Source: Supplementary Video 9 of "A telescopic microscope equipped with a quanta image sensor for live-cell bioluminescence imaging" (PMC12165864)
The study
The authors build a microscope around a very sensitive camera (the QIScope) to film the weak light made by luciferase reporters in living cells, and compare it with an existing bioluminescence microscope and with fluorescence.

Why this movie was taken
It is a long recording of a low-abundance protein, PINK1, a kinase involved in mitochondrial quality control. Human HEK293T cells carry PINK1 tagged with HiBiT, its expression induced with 100 ng/ml doxycycline, together with LgBiT expressed in the cytoplasm; HiBiT and LgBiT join to form a working NanoLuc luciferase. The single colour (purple on black) is this bioluminescence; no excitation light is used and nothing else is labelled. CCCP (10 µM), a mitochondrial uncoupler, was added in the second frame. Single panel, higher-resolution QIScope/6.5×, 50 s exposure, Vivazine substrate, images denoised. The printed clock (apparently h:min:s) runs from 00:00:00 to 18:10:00. Scale bar 50 µm.

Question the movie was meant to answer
Do the brightness and the distribution of the PINK1 signal within cells change after CCCP is added, and if so when and how?

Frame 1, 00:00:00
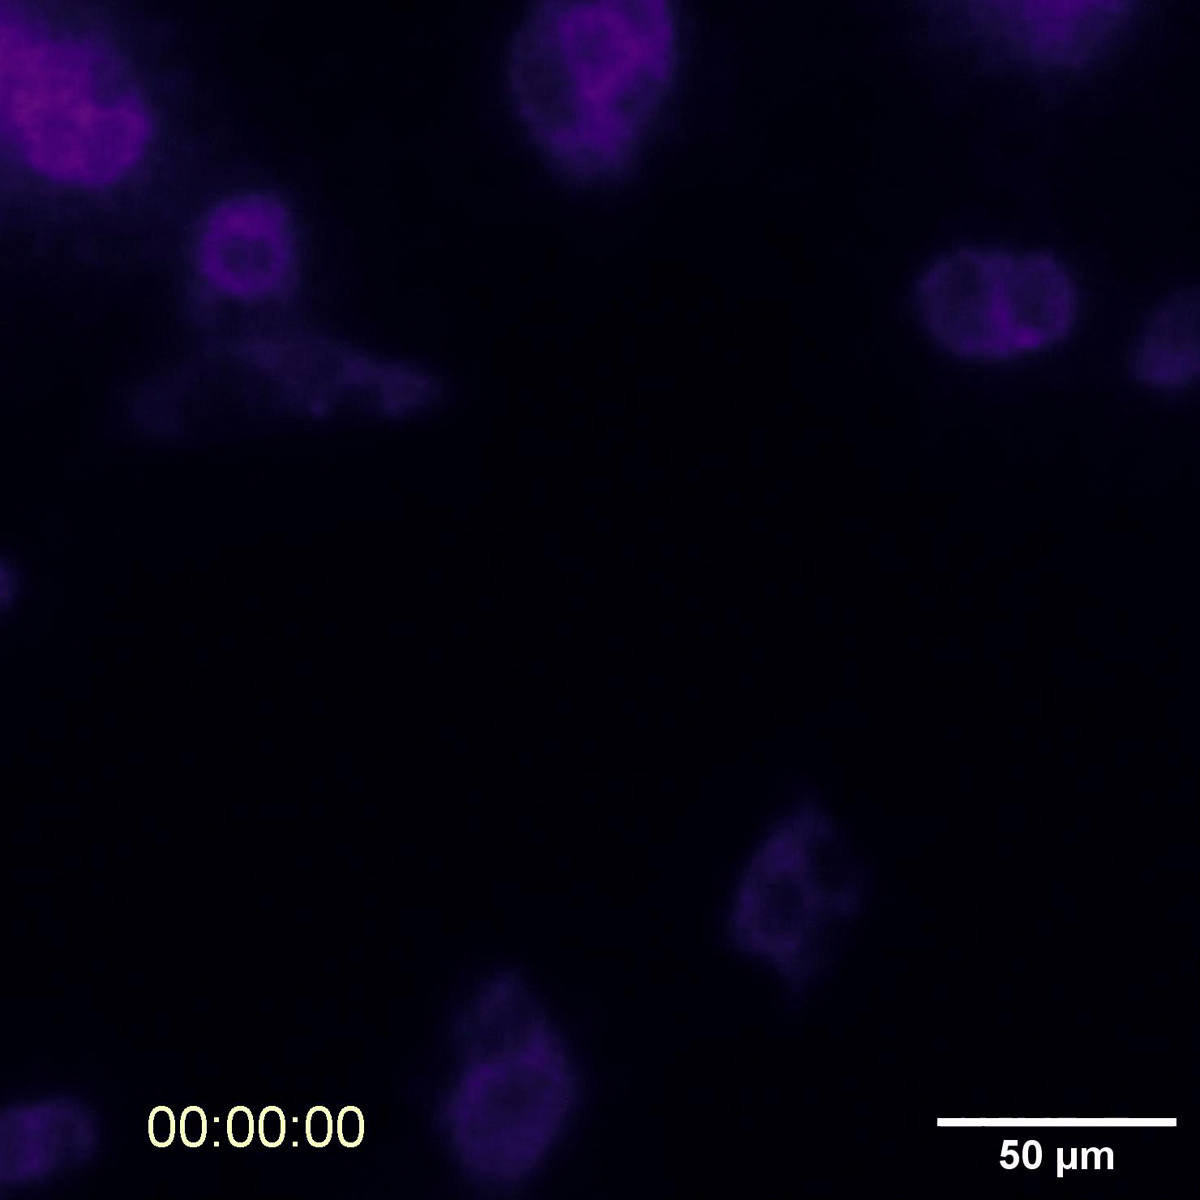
PINK1 is a kinase that healthy mitochondria keep scarce. From other work, the membrane potential draws its N-terminus through the import machinery, the inner-membrane protease PARL cuts it, and the proteasome destroys the released fragment [PMC6694515]. When the potential collapses, import stalls and full-length PINK1 builds up on the outer membrane with its kinase domain facing the cytosol, where it can start mitophagy. CCCP, which carries protons across the inner membrane, will impose that collapse in the next frame. Light here reports HiBiT-PINK1 that cytoplasmic LgBiT can reach, so it should rise if PINK1 is stabilised, though it also depends on LgBiT and substrate supply.

Before CCCP, the cells hold a low but detectable pool of PINK1, probably because doxycycline-driven synthesis partly outpaces degradation. The signal fills the cytoplasm and leaves darker, nucleus-sized ovals, clearest in the small rounded cell and the touching pair. It is mostly diffuse, with a few brighter patches, and shows no resolved mitochondrial network; cleaved PINK1 awaiting degradation may contribute, as may weak activity of LgBiT alone. Cells differ markedly: the rounded cell's upper neighbour, at the field corner, and the large top cell are brightest, while the spread cell below the rounded one is barely visible, probably reflecting unequal expression as well as cell thickness.

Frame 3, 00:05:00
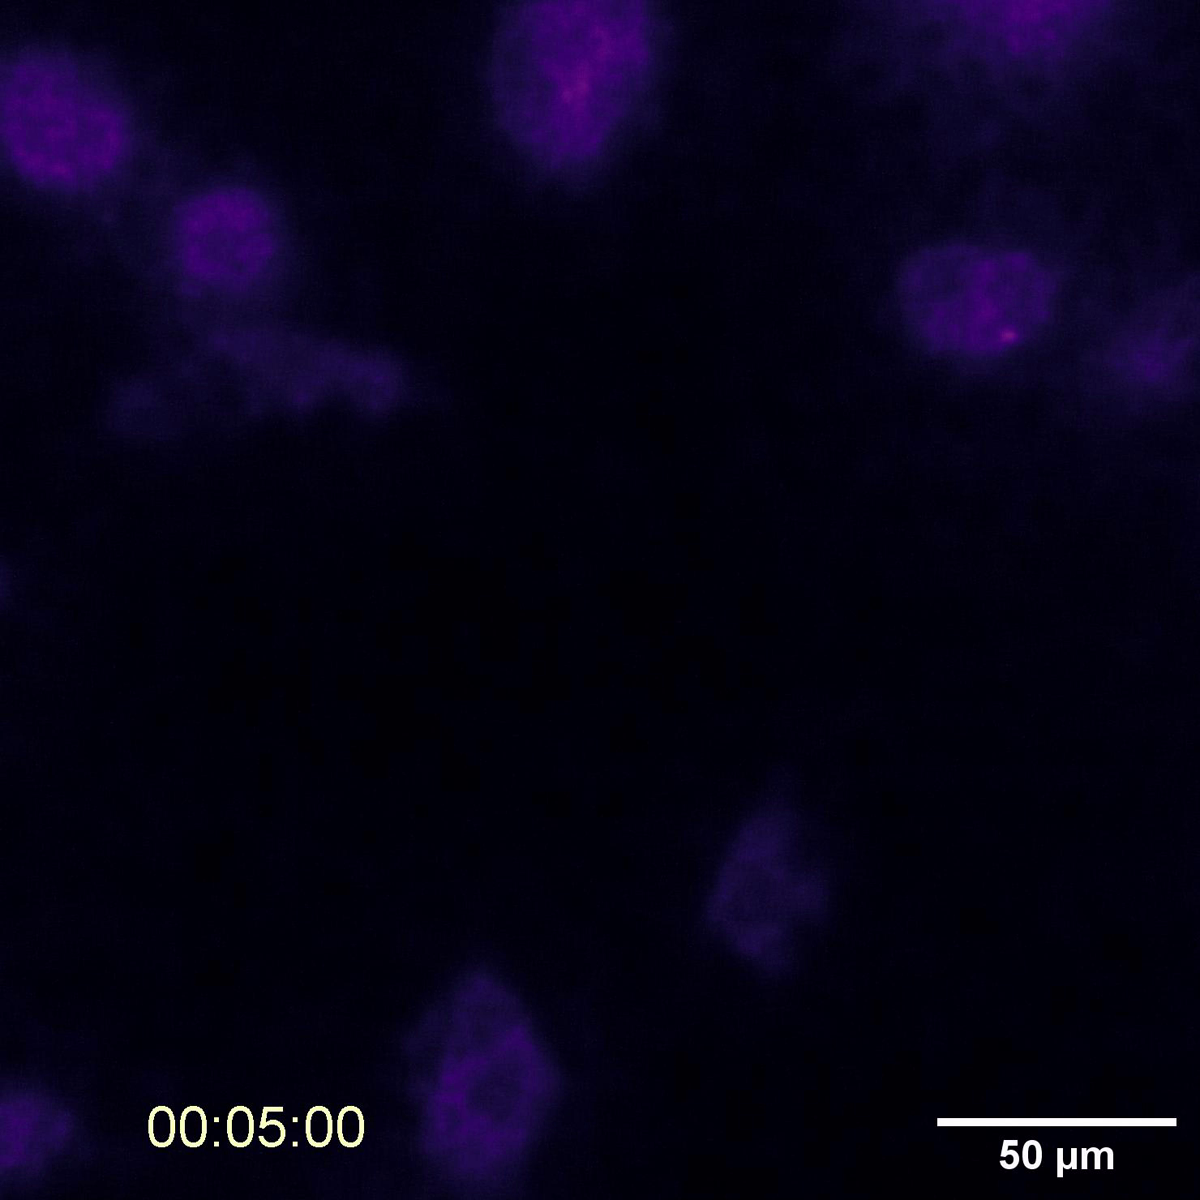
CCCP has only just reached the cells, and their PINK1 pool has not clearly grown. From other work, CCCP collapses the membrane potential within minutes, but PINK1 then accumulates only as fast as new protein is made, so a large rise would be early here. Most cells glow about as they did, the rounded cell's upper neighbour looks dimmer, and a few others look slightly brighter.

The distribution may be starting to change: the patch at the lower edge of the touching pair is now a compact bright spot, the large cell at the top has small bright grains near its centre, and cytoplasm elsewhere looks more granular. Newly stabilised PINK1 gathering on depolarised mitochondria could do this. However, all the cells shifted together and the dark nuclear ovals blurred, as expected if adding the drug moved the dish and changed focus. The bright spot also sits where a patch already existed, so recruitment remains unproven.

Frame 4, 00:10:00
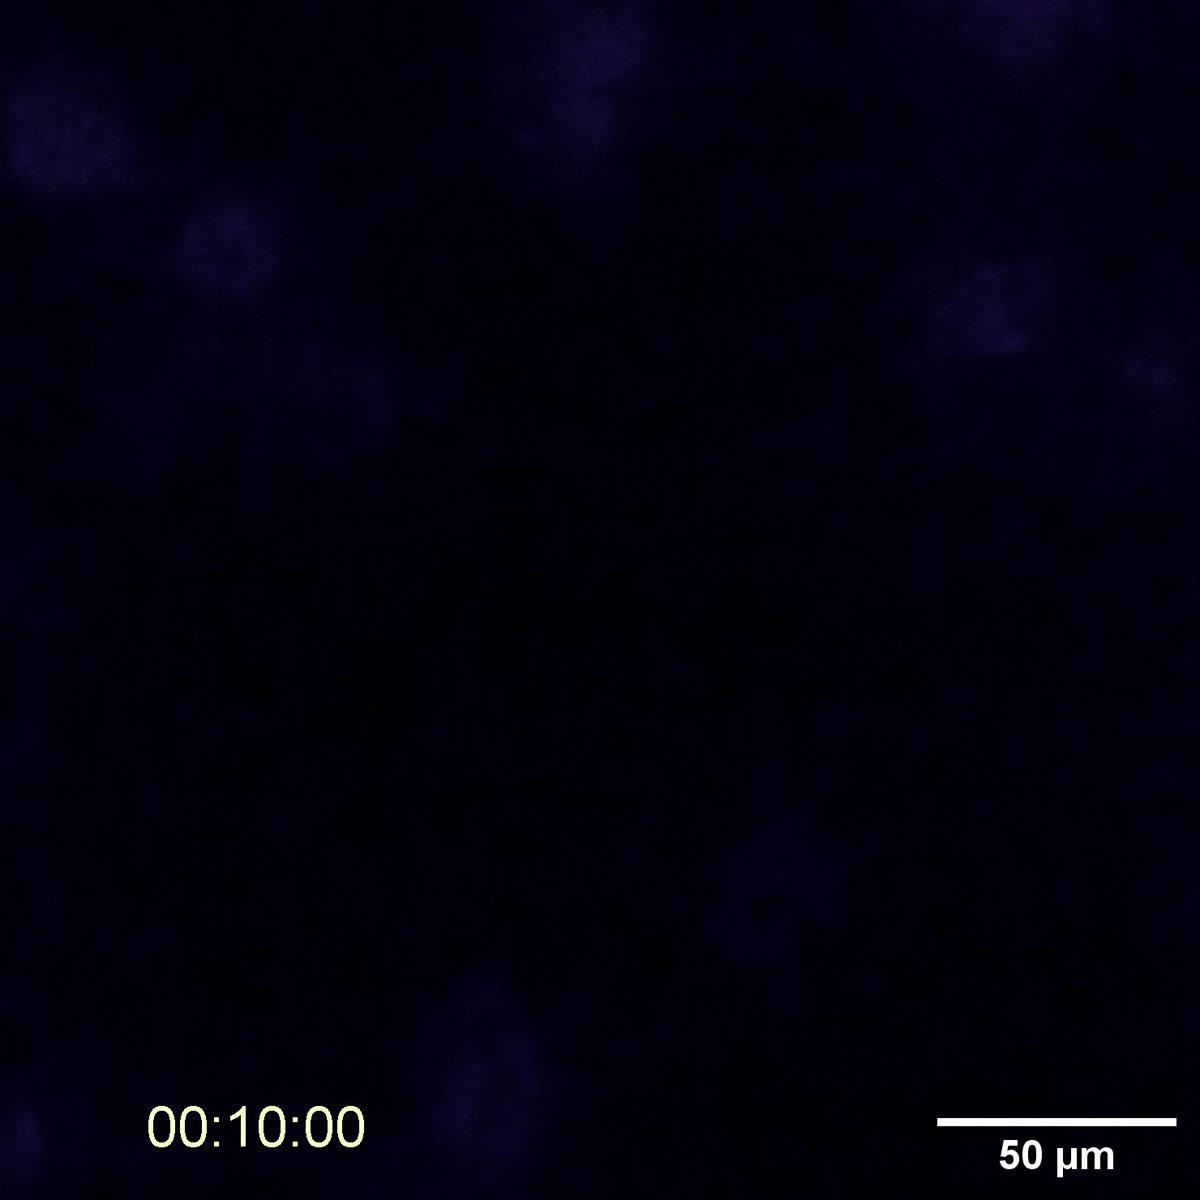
The cells lose most of their light within five minutes of CCCP, the opposite of what PINK1 stabilisation predicts. Bright and faint cells dim together, which points to a shared cause rather than each cell destroying its PINK1. Adding the drug may have diluted or disturbed the Vivazine substrate, or CCCP may have acidified the cytosol and slowed the luciferase. NanoLuc needs no ATP, so energy loss should not dim it directly. A real fall in PINK1 is possible, since cleaved PINK1 is degraded within minutes and energy stress slows translation, but brightness cannot separate these causes here.

The remaining signal is still cytoplasmic: the rounded cell glows as a ring around a dark, nucleus-sized centre, and the lower elongated cell keeps its dark oval. The touching pair stays brighter on the side of its earlier spot, but the spot no longer stands out and the top cell's grains have not sharpened, so the suggestion of early recruitment is weaker, though signal this low could hide small clusters.

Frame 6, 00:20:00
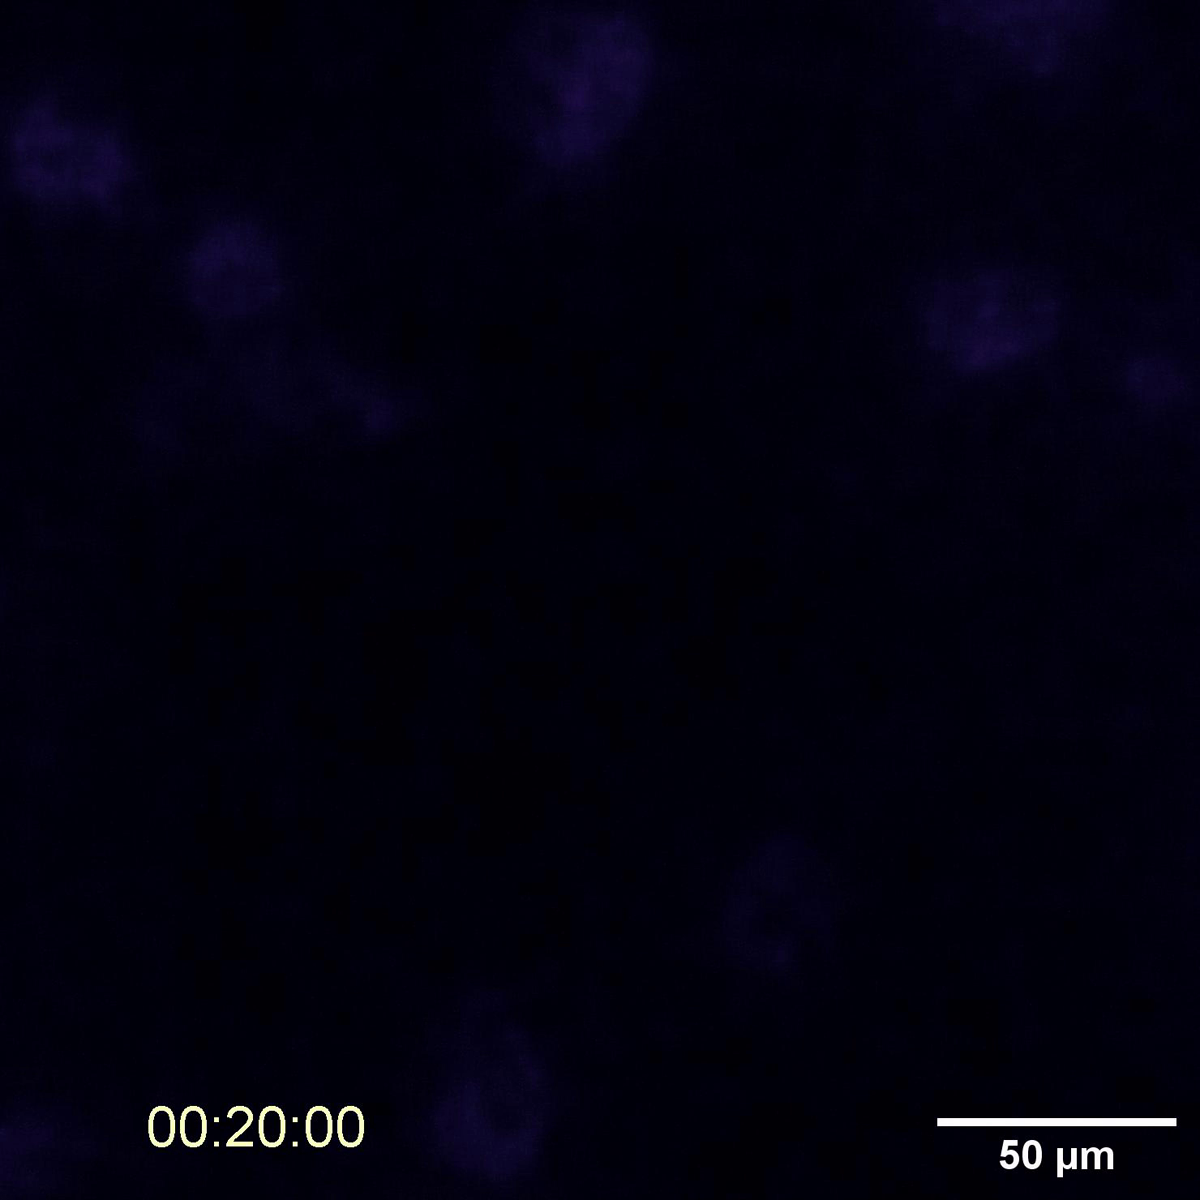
The cells' loss of light has bottomed out, and the PINK1 signal may be starting to recover: most cells dim slightly further at 15 minutes, then glow a little above their 10-minute level by 20 minutes. From other work, full-length PINK1 becomes detectable within tens of minutes of uncoupling as newly made protein escapes cleavage, so early stabilisation fits this timing. However, the cells brighten broadly together and their outlines sharpen, so restored focus or re-equilibrating substrate could explain much of so small a gain. If the rise continues, accumulation becomes more likely.

The signal remains cytoplasmic, now clearly surrounding a dark, nucleus-sized area in the lower elongated cell and its faint neighbour. The elongated cell glows more at one end, and the spread cell below the rounded one has a brighter patch at one tip, faintly present at 15 minutes. PINK1 gathering on clustered mitochondria could cause this, but so could thicker cytoplasm; no mitochondrial pattern is resolved.

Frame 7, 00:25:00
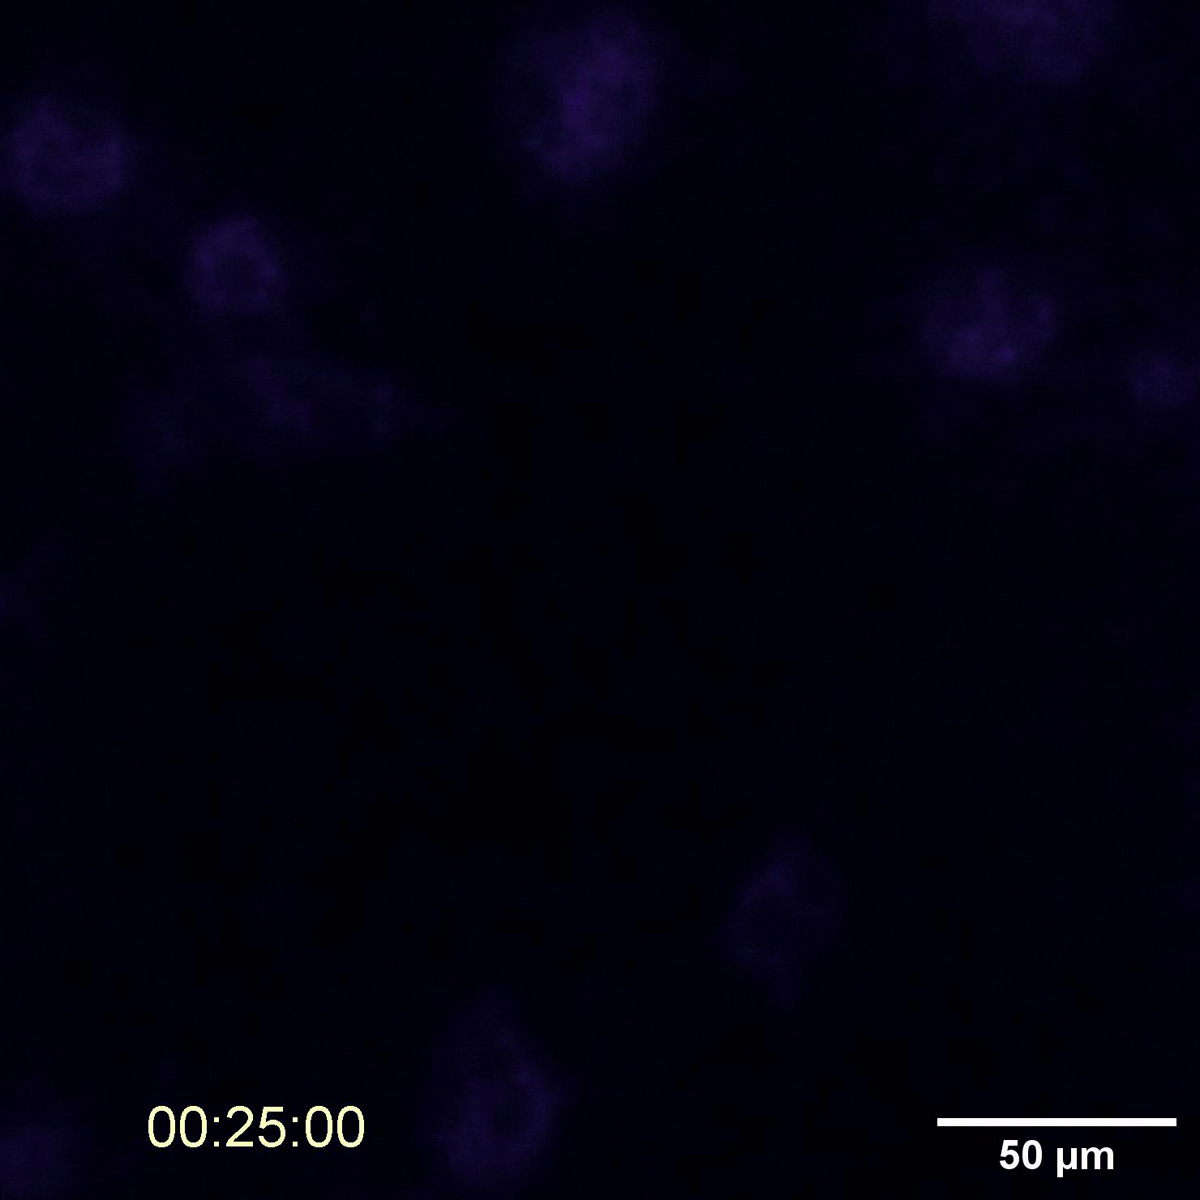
The cells' PINK1 signal creeps upward again, by roughly 10 to 25% in bright and faint cells alike. The two lower cells gain as large a share of their light as the top cell, the touching pair and the rounded cell, although their lower level makes it harder to see. So even a rise still fits recovering substrate or sharper focus as well as it fits early stabilisation on uncoupled mitochondria; it does not yet show cells making PINK1 at different rates.

The cytoplasmic signal also looks less uniform. The rounded cell again shows a ring around a dark, nucleus-sized centre, with slightly brighter patches along it, and the touching pair has small bright grains toward its lower edge, near its earlier spot. PINK1 gathering on perinuclear mitochondria could produce this, though no mitochondria are resolved. In the spread cell, the tip patch has weakened and other faint patches appear nearer its middle, so that tip was probably not a stable site of accumulation.

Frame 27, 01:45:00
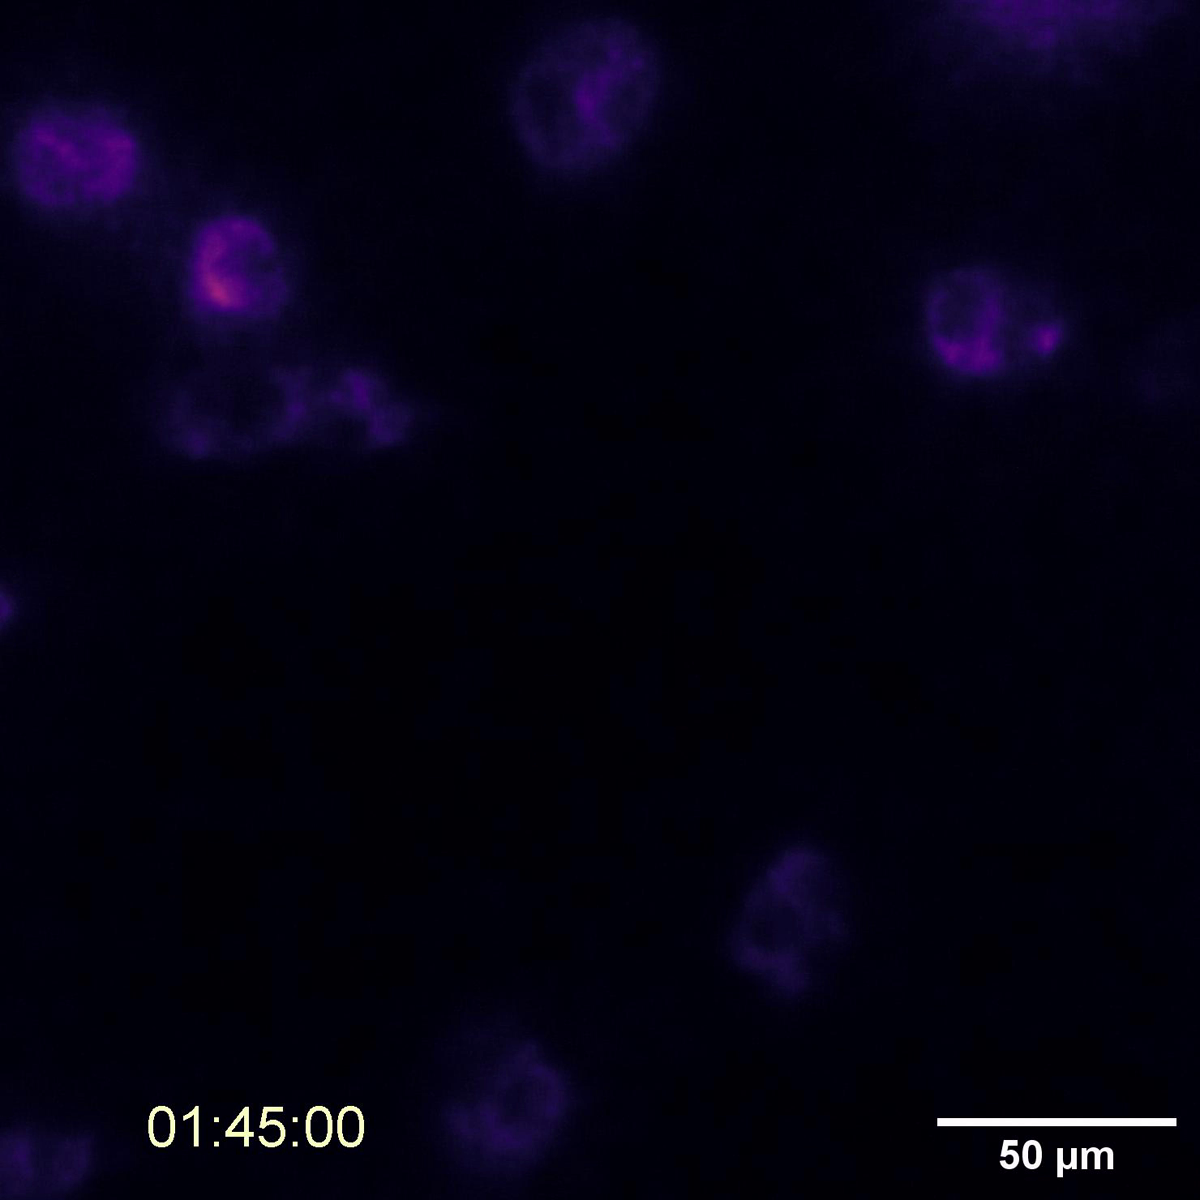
The cells are now accumulating PINK1, as expected if uncoupling has blocked its import and cleavage; in HeLa cells given the same dose of CCCP, mitochondrial PINK1 also rises steadily over two hours [PMC6694515]. The signal climbs gradually over 80 minutes, a pace that fits new synthesis escaping degradation. The rounded cell and its upper neighbour gain about two-and-a-half-fold, while the top cell and the two lower cells gain only about 40 to 65%. Yet light is only now back near its level before the drug in the rounded cell, its upper neighbour and the touching pair, and still well below it in the top cell, so part of this climb could be recovery from the dip. Shared substrate recovery or refocusing alone would not easily explain such unequal gains, so stabilisation is now the better reading, with expression probably setting each cell's rate.

The distribution changes too. The rounded cell's ring has become one-sided by about 50 minutes, then intensifies into a crescent beside the dark nuclear area. The touching pair develops bright patches at its lower edge and far side, and the spread cell shows clumps around a dark oval and at one end. PINK1 is probably concentrating on depolarised mitochondria that cluster beside the nucleus, but without a mitochondrial marker, thicker cytoplasm could contribute. Mitophagy itself is not shown.

